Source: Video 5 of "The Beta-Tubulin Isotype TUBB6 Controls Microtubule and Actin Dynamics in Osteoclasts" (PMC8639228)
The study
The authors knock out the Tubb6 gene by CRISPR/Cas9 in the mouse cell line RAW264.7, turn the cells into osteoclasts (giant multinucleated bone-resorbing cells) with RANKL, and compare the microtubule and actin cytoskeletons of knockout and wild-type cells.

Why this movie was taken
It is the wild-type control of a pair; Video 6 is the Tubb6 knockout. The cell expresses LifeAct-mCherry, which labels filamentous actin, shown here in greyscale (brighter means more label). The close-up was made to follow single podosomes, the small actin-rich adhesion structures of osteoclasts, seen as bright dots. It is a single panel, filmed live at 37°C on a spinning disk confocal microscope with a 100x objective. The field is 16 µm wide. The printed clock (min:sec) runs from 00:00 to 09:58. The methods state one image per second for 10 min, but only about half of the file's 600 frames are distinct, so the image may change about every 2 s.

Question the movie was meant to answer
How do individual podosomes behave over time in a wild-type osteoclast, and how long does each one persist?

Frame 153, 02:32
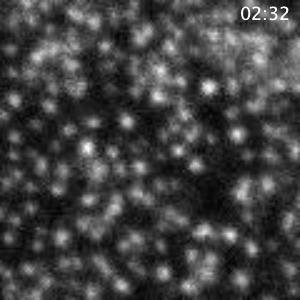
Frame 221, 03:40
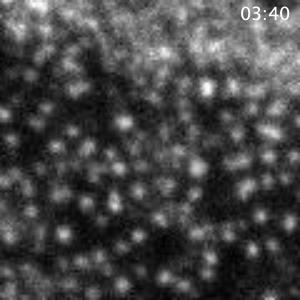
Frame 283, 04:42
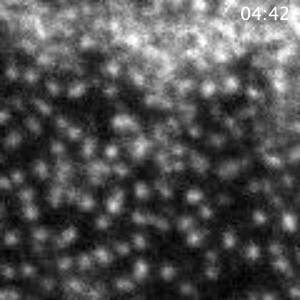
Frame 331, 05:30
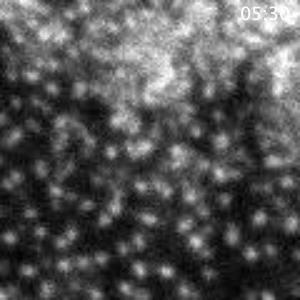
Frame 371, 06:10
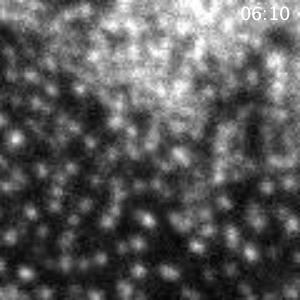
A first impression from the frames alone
One long-lived core stretches, blurs into a patch and is succeeded by two stable cores on the same site: possible slow podosome fission. Frames: a round core is present by about 02:16, widens sideways from about 03:40, looks bilobed around 04:16-04:42, and is a broad patch at 05:07-05:41. From about 05:58 two discrete cores roughly 0.9 µm apart straddle nearly the same site, and the pair stays recognisable until about 07:24. Note 5 stopped at the patch and judged that the core had not clearly divided; the later frames reopen that. Established: podosome fission is described in macrophages and osteoclasts and is usually thought of as quick. Inference: this would be fission over 2-3 minutes through a low-density intermediate. Dissolution followed by two new cores is the main alternative.

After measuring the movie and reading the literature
One podosome persists as another appears beside it
In one bone-resorbing cell, one actin adhesion dot stretched sideways for about a minute and a second lasting dot then appeared about 0.85 µm away, but the original dot never disappeared and the movie cannot show whether the second one split from it or formed independently beside it.

The decisive test, whether the second core is made of the first, could not be passed here. Tracking the stretched core's right lobe backward from the new core connects them; tracking it forward loses it. This is one event in one cell.

Podosomes are small actin columns that osteoclasts constantly build and dissolve. The first reader saw one core stretch, blur into a patch and be succeeded by two cores, and proposed slow fission.

The stretch is real. The core is nearly round at frames 166-211 and reaches an aspect ratio of 1.70 at frame 261. Drift was small and a neighbour stayed round. Two lobes about 0.54 µm apart fit the stretched core only slightly better than one ellipse, and no valley separates them. The later pair is real too, 0.84-1.04 µm apart.

The middle of the story was wrong. The original core is not lost. It shifts left and remains the left member of the pair, with a peak of 177-220 grey levels through the patch phase against 23-35 in dark areas nearby. Only the right core is new. It is a separate maximum from frame 296, about a minute earlier than reported, and strengthens until about frame 441. The patch is these two cores plus a spur of actin joining the haze.

For division: the new core rises from a shoulder attached to the mother, and actin between them never reaches the dark level. Against it: the haze was rising anyway; the new maximum lies about 0.4 µm from the lobe; the stretch had relaxed by frame 296; and the spacing is ordinary, since new cores here start a median 0.88 µm from an established one. After prolonged stretching, a lasting core appeared along the long axis in 20 of 49 wild-type episodes and across it in 14 of 49; in the knockout movie, 8 and 3 of 33. The axial excess is weak, untested statistically, and inflated if a faint newcomer makes its neighbour look stretched.

I put budding or partial fission at 0.45 and independent nucleation beside a persistent core at 0.43.

The source paper measured life spans only; neither Figure 4 nor Supplementary Figure 4 shows this. Fission is already an accepted origin of podosomes: a macrophage study scores births as fission or de novo, and an osteoclast study names fission as a route to clusters. What remains is one ambiguous, slow example. A ring marker such as vinculin, or photoconverted actin in the mother core, would decide it. Interest is low.

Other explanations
R1 (0.43): independent nucleation beside a persistent core. FOR: ordinary birth spacing, position offset, relaxed elongation, rising haze, weak base rate. AGAINST: the new core begins inside a shoulder joined to the mother, and mothers of births within 1 µm tend to be stretched towards the newcomer (angle under 30 degrees in 52% of 250 WT and 56% of 73 KO births, chance 33%). That tendency is confounded, since a faint unresolved newcomer would itself make the mother look stretched.
R2 (0.06): two cores already unresolved within one spot that later moved apart. FOR: slight elongation at frames 101-131 (1.34 to 1.20). AGAINST: near-round at 171-211.
R3 (0.02): dissolution then two new cores. The left core stays well above the dark level.
R4 (0.02): a neighbour drifting in. No separate core travels in; the cluster near (140,145) stays separate.
R5 (0.02): artefact. Shifts 0.4 px or less, no duplicate frames, neighbour round. Focus change or out-of-focus haze adding to the patch look was not ruled out.

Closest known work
Nearest opened: PMC5802837 (LSP1 in macrophages) scores podosome appearance as 'fission event or de novo formation' and describes precursors as more prone to growth and fission. Same: one podosome giving another. Differs: macrophages; no minute-scale single-event fit in the passages read.
PMC1779809 (opened; osteoclasts): individual podosomes develop into clusters 'by means of fission', citing earlier work. Same: the process named in an osteoclast paper. Differs: not followed in time in the passages read.
Left as new: only a description of one slow, ambiguous example in an osteoclast where the original core persists.
PMC5765046 (opened): fission of whole rosettes in Src-transformed fibroblasts, much larger. PMC9255968 (opened): fused cores in osteoclast belts; no fission in passages returned. PMC5979552 (opened): fusion and fission of actin assemblies, collective scale. PMC3457939, PMC5070766, PMC3609734: opened, nothing relevant on podosome fission.
Destaing 2003 (PMC149981) and Luxenburg 2012 (PMC3346827) are not in the open collection. Evans 2003 and Kopp 2006 were not found and are known here only through citations.

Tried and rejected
Two-Gaussian fit in a fixed box: jumped to a neighbouring cluster before frame 281; only later separations agreeing with a check are used. Moving-window fit: followed the left core and spur after ~291, so used only for the elongation phase. Forward sequential fit: lost the right core; reported as a negative. Round-core control (124/983 WT, 42/521 KO along a random axis): much lower than 20/49 and 8/33, but unfair because crowded sites are both elongated and birth-rich; the across-axis control (14/49, 3/33) is the fairer one and shrinks the effect. No significance test was run. Automatic linking gives many tracks lasting all 600 frames and may bridge successive cores, so absolute lifetimes are not claimed, including that of the left core. Two-colour or photoconversion tests cannot be run on this file.

